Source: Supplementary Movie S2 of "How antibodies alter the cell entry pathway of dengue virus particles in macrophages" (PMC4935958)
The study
The authors compare how dengue virus particles, with or without bound antibodies, enter mouse macrophage-like P388D1 cells, using live imaging, endocytosis inhibitors and mutant proteins.

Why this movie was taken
It is part of a set filming the actin cytoskeleton of living cells after different additions, including a mock-treated control. Here the cells received standard dengue virus (serotype 2, grown in mosquito cells) already bound by a human antibody against the viral envelope protein. According to the methods, virus for live imaging was UV-inactivated. Cells express eYFP-Actin (green), which reports actin. The virus carries the red dye DiD, but that channel is not shown, so particles cannot be seen. Single panel, one focal plane, spinning disk confocal, 63x objective, one frame per 4.5 s. The legend states 300 frames; the file has 292 (about 22 min at that rate). No clock or scale bar is visible in the supplied frames, and the time between virus addition and the first frame is not stated.

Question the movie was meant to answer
How do the cell shape and the actin signal behave over time in cells given antibody-bound dengue virus?

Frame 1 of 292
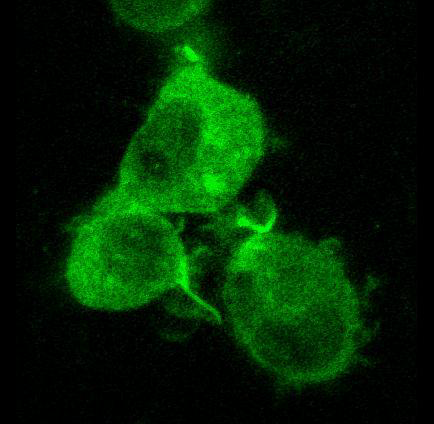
These macrophage-like cells rebuild their actin continuously: monomers in the cytoplasm feed filaments in the cortex beneath the membrane, and branched or bundled filaments push out ruffles and thin protrusions. Antibody-coated dengue can engage Fc receptors, which in other macrophages signal through Syk and Rho-family GTPases to drive actin assembly and uptake [PMC4789268]. The movie asks whether such complexes change actin and cell shape; because the virus is UV-inactivated, any response should reflect binding and entry rather than replication.

Three main cells, with part of a fourth, are rounded to polygonal and closely apposed. eYFP-Actin labels monomer and filament alike, so the diffuse cytoplasmic signal probably includes much unpolymerised actin, while the dimmer central regions are probably nuclei. Filaments appear concentrated at the edges: the lower-left cell has a bright, tapering protrusion, and a curved, cup-like fold stands where the upper and right-hand cells meet, so either could own it. Faint fringes on the right-hand cell's free side suggest ruffles or fine projections mostly out of focus. A bright patch inside the upper cell could be an actin-rich vesicle or a ruffle crossing the plane.

The cells are thus already protrusive, but unstimulated macrophages also ruffle [PMC4823870], and since the virus is unseen and its time of addition unknown, this is neither a clear baseline nor evidence of uptake.

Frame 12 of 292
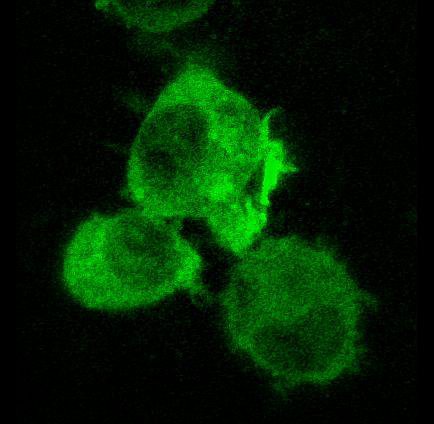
The upper cell is probably driving a large ruffle into the gap beside its right-hand neighbour, showing how fast these cells redeploy actin. Within about 10 s the curved fold between the two cells becomes a dense, spiky actin mass. A thin process then extends from it along the upper cell's flank, and by the end of this roughly 50 s interval, mass and process join that cell as a broad lobe with a bright, jagged margin. This continuity, and cytoplasmic signal as bright as the upper cell's, favour that cell as the owner over the dimmer right-hand cell. Rapid branched assembly, with bundles forming the spikes, would explain the change, though membrane folding or moving into focus could add signal.

Protrusion is local: the lower-left cell's tapering process shortens to a blunt stub, and the upper cell draws in its tip. The upper cell's internal patch persists, arguing against a brief ruffle crossing the plane. Fc-receptor signalling could promote the ruffling, but spontaneous activity remains equally possible.

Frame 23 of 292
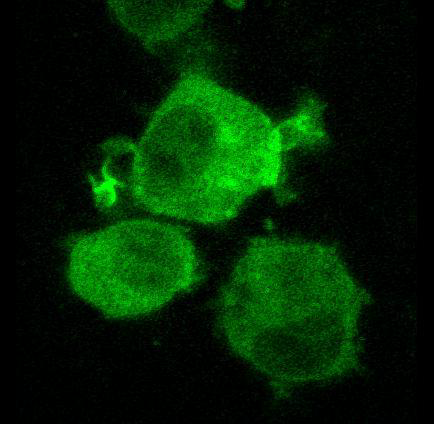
The upper cell is shifting its protrusive activity from one part of its edge to others, as expected when filaments are disassembled and their actin reused within a minute. The lobe next to the right-hand cell narrows and draws back, opening a gap. The spiky mass first thickens and sends out a longer spike, then shrinks into a bright band along the cell margin, probably as filaments turn over and myosin pulls the membrane in. As it subsides, a ruffle spreads from the shoulder just above it.

On the opposite side, a thin, probably bundled process persists for about 30 s before a looped fold with a dense actin tip appears within roughly 9 s. Faint haze there beforehand suggests that part of it moved into focus. The loop resembles a macropinocytic cup, but no closure or internalisation is visible.

The lower-left cell becomes rounder, while the right-hand cell keeps only short projections. Such unequal behaviour could reflect uneven complex binding or intrinsic differences between cells.

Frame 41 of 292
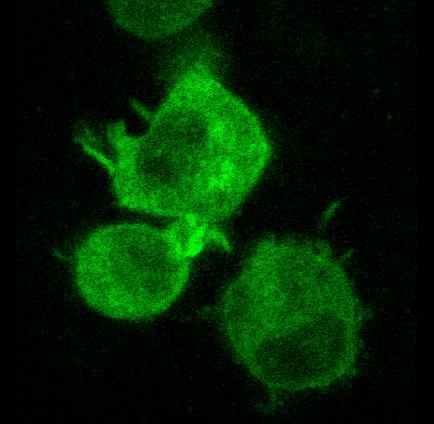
The upper cell is reversing its protrusive side, withdrawing on the right while building a lobe on the left. The looped fold becomes a dense, spiky actin mass within about 10 s and stays intense for nearly 30 s. Over the next 40 s it merges with the cell body and dims to near cytoplasmic levels. This fits a burst of branched assembly followed by filament disassembly as cytoplasm fills the lobe. The dark space inside the loop disappears without leaving an obvious vacuole in this plane, which weakens the macropinocytic reading. As the mass starts to fade, a second rounded veil, crossed by a thin bar, opens at its outer side within about 10 s and lasts roughly half a minute. It too collapses, into thin, probably bundled processes, rather than visibly closing.

Meanwhile the opposite ruffle is gone within about 40 s, leaving a smooth margin, perhaps because the two sites compete for actin or its regulators. A new ruffle then emerges underneath, and within roughly 13 s becomes a bright fold against the lower-left cell, whose own contribution is uncertain. That cell is otherwise rounder, and the right-hand cell extends only thin processes, so vigorous ruffling still belongs mainly to one cell.

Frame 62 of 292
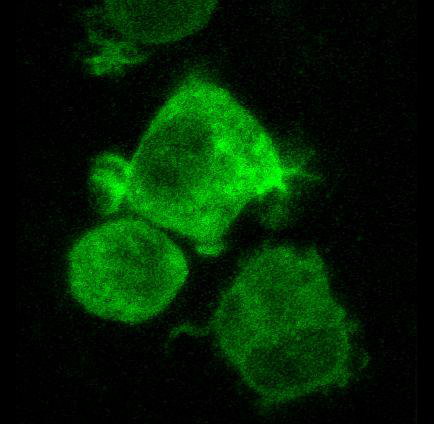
The upper cell now runs several protrusive sites at once, which weakens my suggestion that its two sides compete strictly for actin. Its left processes shorten within about 18 s. The ruffle between the cells instead persists for over a minute, reorganising into curved, branching folds before shrinking to a small lip on the upper cell. The lower-left cell is left smooth, so this ruffle probably belonged to the upper cell.

On the right, where only faint haze was visible, a very dense actin wedge appears within about 18 s. In the next 30 s or so it merges with the cell corner, leaving a veil and thin spikes, consistent with rapid assembly followed by contraction or spreading. A new loop forms on the left, again cup-like but without visible closure.

The fourth cell, at the top, also develops a looped ruffle that becomes spiky, so vigorous ruffling is no longer confined to one cell. The right-hand cell mainly extends a thin, curved process. A shared stimulus is possible, but asynchronous spontaneous ruffling fits equally well.

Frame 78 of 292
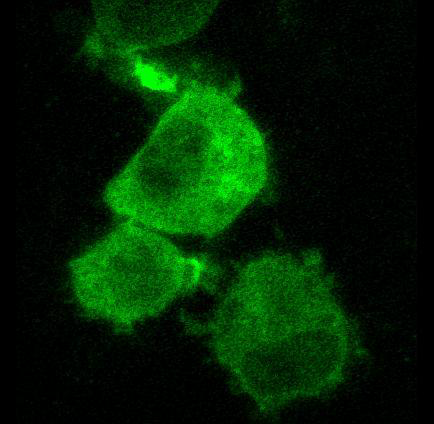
The upper cell repeats its assemble-and-fill cycle on the left while opening a new site at its top. The left loop collapses into a compact, actin-rich fold within about 35 s, then becomes a broad lobe that dims towards cytoplasmic levels, again without a visible closed vacuole. On the right, the spikes give way to a downward process and a thin, looped veil, which disappears to leave a smooth margin, probably through filament disassembly and retraction, although loss of focus could contribute.

Between the upper and fourth cells, where only haze was visible, a small forked actin structure appears and within about 22 s becomes the densest mass in view. Its brightness and nearness to the upper cell suggest that cell built it, but the fourth cell also sends a thin process towards it, so ownership is uncertain.

The lower-left cell now ruffles too: a thin process becomes a bright, cup-like fold within about 13 s. Its earlier quiescence was therefore temporary, weakening the idea of fixed differences between cells. Without visible virus, the trigger remains unknown.

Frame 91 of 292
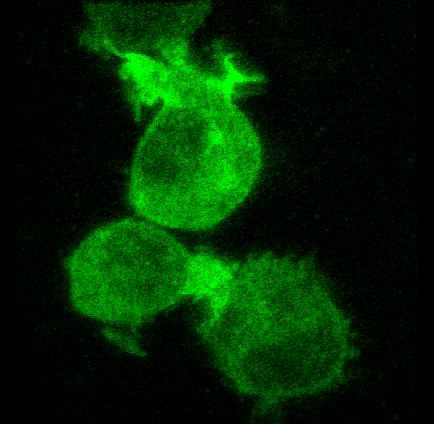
The upper cell is polarising towards the fourth cell, with its protrusions now gathered at one end. Over about 30 s the dense actin mass spreads and frays into spikes, then cytoplasm fills the space behind it, making a broad front continuous with the upper cell. This supports my view that the upper cell built it, though overlap with the fourth cell's now ragged edge hides part of the boundary. Meanwhile the old left lobe withdraws, leaving a smooth, rounded rear, probably through local disassembly and myosin contraction. At the opposite shoulder a faint looped veil condenses within about 30 s into a spike with a dense base, which then forks.

The lower-left cell follows a similar sequence: its cup-like fold extends a thin process to the right-hand cell within about 18 s, forms loops, then fills in as a dense lobe against that neighbour. A thin sheet also appears beneath it, probably attached out of plane. Both advances end at neighbouring cells, so contact may guide them, but no visible closed vacuole indicates uptake.

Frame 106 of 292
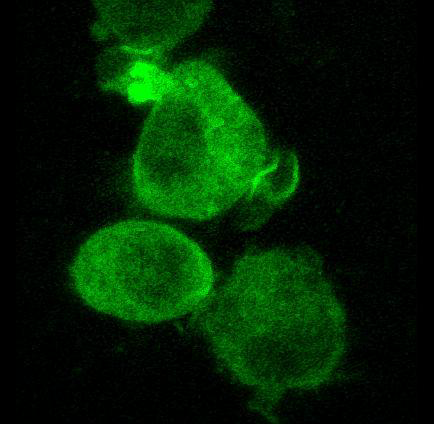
The upper cell has finished one round of protrusion and started another, so the polarity I described last time was short-lived. Its broad front towards the fourth cell fills and dims into a smooth dome within about 35 s, while the forked spike gives way to a looped veil that thins to an arc and is gone within about 55 s. Actin then builds again at the dome's left corner, from a small patch to a very dense, two-lobed mass in about 30 s, probably by renewed branched assembly. On the opposite flank, where there was only haze, a thin line seemingly separate from the cell appears, probably a ruffle sheet cut edge-on. It lengthens, then becomes a curved fold and loop, still without visible closure.

The lower-left cell's dense lobe dims and rounds into the body, and its lower sheet disappears. Reaching a neighbour therefore did not stabilise that protrusion, which weakens contact guidance. The right-hand cell changes little.

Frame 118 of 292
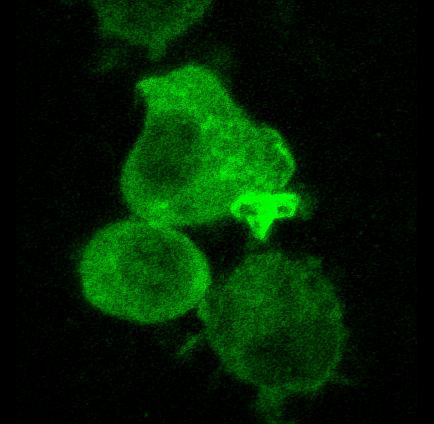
The upper cell moves its main site of actin assembly from its top to its lower right within about a minute. The two-lobed mass beside the fourth cell shrinks steadily to a small, dim corner and draws away, probably through filament disassembly and contraction. Meanwhile a small actin focus appears below the flank loop, becomes a spiky mass within about 18 s, and then a dense three-pronged structure pointing towards the right-hand cell. The overlapping timing fits actin or its regulators being shared between sites, but does not prove it.

The flank loop's outer arc lengthens and persists for about 45 s before cytoplasm fills behind it within roughly 10–20 s, making a lobe. This supports my edge-on ruffle reading and again argues against a closed vacuole. The new mass, however, encloses two actin-poor pockets: possible macropinocytic cups, or simply folds in this plane.

The upper cell also bulges onto the lower-left cell, which, like the right-hand cell, changes little.

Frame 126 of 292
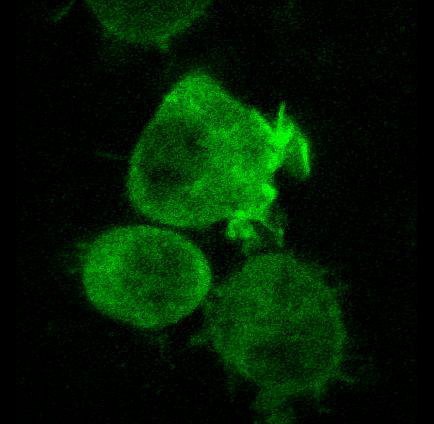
The upper cell is restarting assembly on its right flank while the mass below is dismantled, so a cytoplasm-filled lobe need not be the end of its ruffling cycle. The flank lobe narrows and gains a dense actin cap within about 10 s. After roughly another 10 s as a compact cap, it opens within about 9 s into a spike and an angled flap, probably by renewed branched assembly with some bundling, although an out-of-plane ruffle tilting into view could contribute.

Over the whole 36 s, the three-pronged mass frays into spikes and dims to small folds, consistent with filament turnover. Its two actin-poor pockets disappear as it frays, with no lasting vacuole behind them in this plane, which favours folds over completed macropinocytic cups.

The upper cell also loses its top corner and pulls away from the lower-left cell, opening a narrow gap, probably through cortical contraction. Thin processes now lie between the fraying mass and the right-hand cell; either cell could own them.

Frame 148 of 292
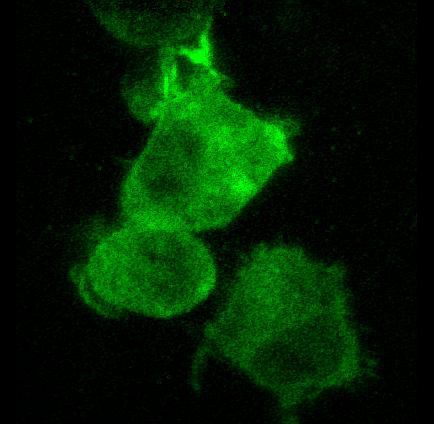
The upper cell swings its actin assembly back to its top, close to a site it dismantled about two minutes earlier. A thin process appears there, and within about 18 s a very dense actin mass sits at the fourth cell's edge, joined to the upper cell by a stalk. Over the next 30 s or so, folds and a rounded veil develop beside it, probably by branched assembly with some bundling. The fourth cell may contribute to the mass, and the repeated choice of this side leaves local contact cues possible.

Meanwhile the right flank's spike lengthens within 18 s, then its mass dims as cytoplasm fills a pointed, later blunt corner. On the left flank a thin process gives way to a small ruffle that is absorbed within about 40 s. The folds below merge into a straight margin, but an actin-rich patch just inside it persists for about 50 s: folded cortex or vesicle-associated actin, not proof of uptake.

The upper cell closes its gap with the lower-left cell, whose far-side process shortens before curved folds form there. The right-hand cell separates from that neighbour, showing no comparable dense ruffle.

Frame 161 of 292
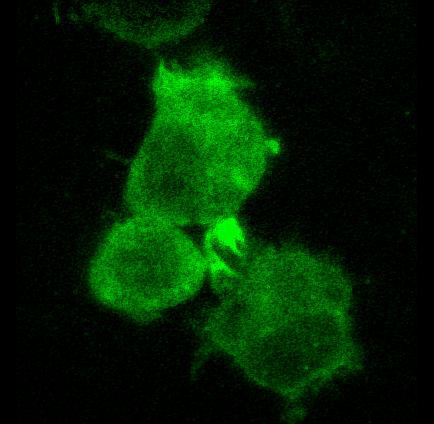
The upper cell appears to be swinging its actin assembly from its top back to its lower edge, near where it built the three-pronged mass earlier. The dense mass beside the fourth cell fades over about 30 s as its stalk fills with cytoplasm. The adjacent folds and veil close up into an apparent ring, which narrows and then merges into a broad, ragged front within about 9 s. No lasting vacuole is visible, so this cup-like stage again gives no evidence of uptake.

Below, a faint thin process becomes a very dense, forked mass within about 27 s, probably by rapid branched assembly with bundling. Its brightness suggests the upper cell, but it touches all three neighbours and ownership is uncertain. The repeated alternation of sites fits a shared actin supply without proving it.

The right flank retracts to a small actin-rich knob, probably through contraction, while the inner patch persists but dims. The lower-left cell's curved folds disappear within about 30 s.

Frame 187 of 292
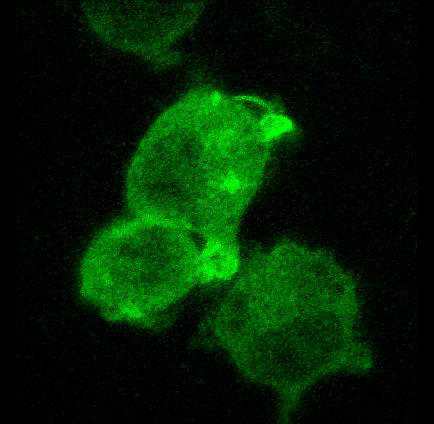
The upper cell is filling its lower protrusion with cytoplasm while moving strong actin assembly from its top to its right shoulder. Its ragged upper front collapses into a tapered, then rounded dome, probably through disassembly and contraction. Below, the forked mass condenses within about 40 s into a compact, hollow fold. A widening stalk then joins it to the upper cell, supporting that cell's ownership, although thin processes also touch the lower-left cell. The fold still looks ring-like after more than a minute: an open cup, folded membrane or a vacuole could all explain it, so uptake remains unproven.

On the shoulder, the old knob vanishes within 18 s. Later a small spike, then a ring, gives way within another 18 s to a dense wedge and a thin arc, consistent with rapid branched assembly.

The inner patch brightens again, so its earlier dimming was temporary; it may be vesicle-associated actin or a fold crossing the plane. The fourth cell briefly extends a faint looped veil towards the upper cell.

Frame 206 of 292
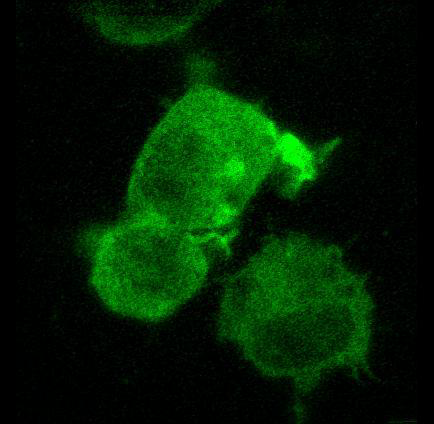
The upper cell is concentrating actin assembly on its right shoulder while dismantling its lower protrusion. Within about 27 s the shoulder's dense wedge and arc break up into spikes and a small loop, which then merge into a ridge of actin with long, forked processes, probably through branched assembly with some bundling. The ridge's upper part later dims as cytoplasm fills a broad shoulder, leaving a dense mass at its outer end, with a spike and a faint veil.

Below, the hollow fold opens into a clear ring within about 13 s, then dims, tapers and retracts, probably through disassembly and contraction. Small loops form at its tip before only thin, branched folds remain beside the lower-left cell. The changing pockets favour folds or open cups over one stable vacuole, though internalisation out of plane cannot be excluded. The inner patch persists.

The lower-left cell loses its lower folds and rounds up, with a faint veil on its far side. The right-hand cell replaces a blunt corner with fine spikes, still without a dense ruffle.

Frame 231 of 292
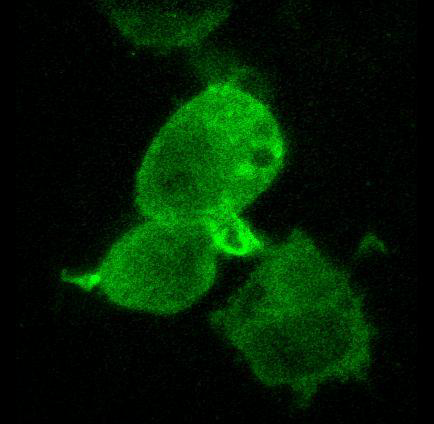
The upper cell folds its shoulder ruffle back into the body, leaving the strongest hint of macropinocytosis so far. Within 18 s the dense mass opens into a stalk with a long, probably bundled process and a descending arm, which curls into a loop. Over the next 40 s or so, both shorten as cytoplasm fills the corner. The loop narrows and collapses without a matching vacuole, but after about a minute rounded actin-poor compartments appear beneath the stalk, some way from the loop. The clearest persists for about 36 s as the margin smooths, next to the actin-rich inner patch that was already there. Unlike earlier pockets, it survives ruffle collapse, so it may be a macropinosome; a pre-existing vacuole moving into focus or an infolding still open out of plane remains possible, and no virus is visible.

Between the lower-left and right-hand cells a thin arched fold of uncertain ownership lasts for nearly a minute. The upper cell probably also builds the next ruffle beside the lower-left cell, where a faint loop becomes a dense, tapered ring within about 36 s, consistent with renewed branched assembly.

The lower-left cell extends a far-side process that gains a dense base. The fourth cell briefly reaches the upper cell with a broad veil, then withdraws.

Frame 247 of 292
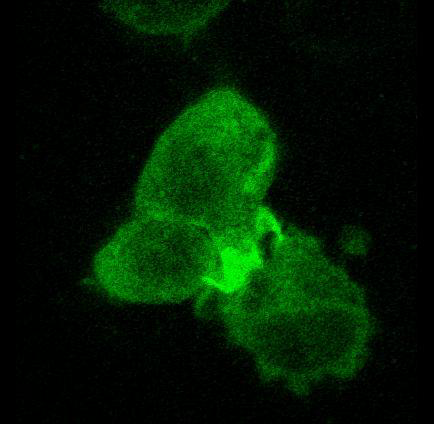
The upper cell is pushing a new actin-driven protrusion between its two lower neighbours. Within about 13 s the ring becomes a dense fan, which sends spikes towards the right-hand cell before massing into a wedge. Cytoplasm then fills a broad neck behind it, which supports the upper cell's ownership. The ring's hollow is lost early, so it was probably an open fold. From about 50 s a side flap curls up and arches to the right-hand cell, consistent with continued branched assembly.

The possible macropinosome shrinks to a slit within about 36 s and soon cannot be distinguished, while actin beside it brightens and later spreads into a band along the margin. A shrinking macropinosome, a flattening infolding or movement out of plane would all fit. The right-hand cell also shows dark compartments beside the wedge although it builds no dense ruffle, so such a compartment need not come from a closed ruffle, and uptake remains unproven.

The lower-left cell retracts its far-side process within about 50 s. Thin arcs around the cells, seemingly detached, are probably ruffles cut edge-on; the one beyond the right-hand cell curls into a loop, then a rounded patch.

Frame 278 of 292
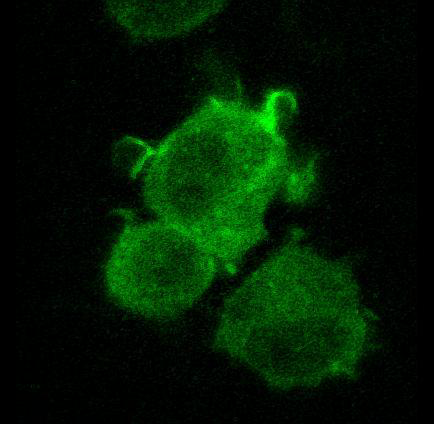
The upper cell dismantles its lower protrusion and then restarts actin assembly around its top and flanks, again moving sites without a lasting direction. Its dense wedge thins into a band along the right-hand cell, stays dense at its tip for about 50 s, then dims as cytoplasm fills the neck. The side flap becomes a spiky mass, arches over the right-hand cell and shrinks to a knob after about 100 s. The neck then shortens and a clear gap opens between the two cells, probably through disassembly and myosin contraction, so this contact was also temporary.

Only haze lies above the upper cell until a small fold appears there and becomes dense within about 15 s. A ruffle off the right flank and then a loop on the left shoulder follow, so the three sites start over about half a minute. That spread fits a wave of activation or actin released from the old protrusion, but separate local bursts would do, and part may have moved into focus. The loops show no closure. The margin band breaks into patches, then blurs, without a resolvable macropinosome.

Beneath the lower-left cell, a thin T-shaped ruffle, probably edge-on, comes and goes as that cell rounds up.

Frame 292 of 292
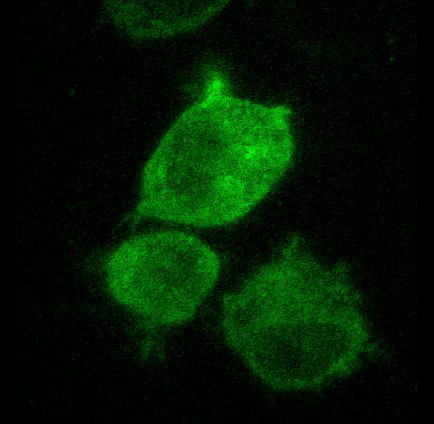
The upper cell ends the movie by folding most of its ruffles back into a smoother, oval body while starting one new site at its top. The flank ruffle merges within about 23 s, the left loop briefly becomes ring-like and is absorbed within about 40 s, and the right-shoulder loop condenses, then shrinks to a small corner by the end. This staggered collapse suggests local disassembly and contraction. The lower protrusion also retracts, opening a gap from the lower-left cell.

Actin-rich patches become clearer inside the right flank as its ruffle merges, possibly folded cortex or vesicle-associated actin; no macropinosome is resolved. A spike near the lower-left cell proves continuous with the upper cell, then fades. At the top, haze becomes a dense projection within about 23 s, reusing an earlier site.

Across about 22 minutes, ruffling continues in asynchronous bursts, strongest in one cell, without lasting polarity. Without visible virus or a known time of addition, this movie alone cannot attribute it to the immune complexes.

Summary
Macrophages remodel their surface by polymerising actin beneath the membrane and then dismantling those filaments for reuse. Here the upper cell repeats a cycle: a thin process or loop becomes a dense eYFP-Actin mass within about 10–40 s, then often fills with cytoplasm, dims and withdraws. Branched assembly, filament turnover and myosin contraction probably drive these steps, but none was tested.

The upper cell ruffles towards its right-hand neighbour in the first minute, then on its left by 3 min and at several sites by 4.6 min. It pushes towards the fourth cell around 6–8 min and again at about 11 min, with lower-right activity near 9 min. From 12 to 21 min its main sites are its lower edge, right shoulder and top. By 21.8 min most ruffles have merged and one new top projection is growing. The lower-left and fourth cells ruffle intermittently, while the right-hand cell makes mainly fine projections. No cell spreads steadily or keeps a lasting polarity. Signal in the three cell bodies falls by roughly a third or more over the movie, as bleaching would cause, so only the rapid local changes are informative.

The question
The movie partly answers the question. It clearly describes the behaviour: cell bodies stay compact while their edges change continually, and actin signal rises locally and briefly. Frames 1, 62, 126, 206 and 292 show successive ruffling sites on the upper cell and weaker activity in its neighbours. The ruffling neither builds steadily nor clearly stops.

The companion movies make a link to the immune complexes plausible. In the sampled frames of the mock control (Movie S4), the one cell keeps its outline, with fine projections and one dense knob that stays for many minutes, rather than a succession of large, short-lived ruffles. Cells given antibody-bound immature virus (Movie S6) ruffle vigorously from several cells at once. But one mock cell is a small sample, unstimulated macrophages can ruffle [PMC4823870], and here activity is already present in frame 1 with virus unseen and its time of addition unknown. Uptake is also unproven: the best candidate compartment, around frames 220–243, could be an infolding. In Movie S8, which shows this type of complex, a particle beside a ruffling cell is still outside at the end, so ruffling alone does not mean capture.

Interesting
First, the upper cell's right flank and top tend to ruffle in turn, most clearly in frames 106–161: dense actin at these sites is negatively correlated over the movie (r about −0.3) more than shifted records would give. Its lower edge shows no such relation with either, and sites also coexist (frame 62). Right and top may share actin or regulators such as active Rac, but confidence is low with one cell. Volumetric imaging with a Rac sensor, plus local photoactivation of Rac, could test this.

Second, the most vigorous ruffler has the strongest eYFP-Actin signal, while the dim right-hand cell makes no comparable ruffle. Expression level might influence ruffling, or thicker or activated cells might simply look brighter. However, the lower-left cell is almost as bright and ruffles far less, and the dim fourth cell does form loops, so expression is not a sufficient explanation. Ruffling could be scored against expression in many cells, using a second actin probe and mock controls.

Third, one actin-rich patch can be followed inside the upper cell for about 8 min (frames 135–242), far longer than any ruffle, and actin-poor compartments appear beside it near frame 220. These could be vesicle-associated actin and a macropinosome, or membrane folds. Similar dark compartments in the right-hand cell, which builds no dense ruffle, weaken the macropinosome reading. Confidence is low. Fluid-phase dextran, a membrane dye, the DiD channel and z-stacks would distinguish them.

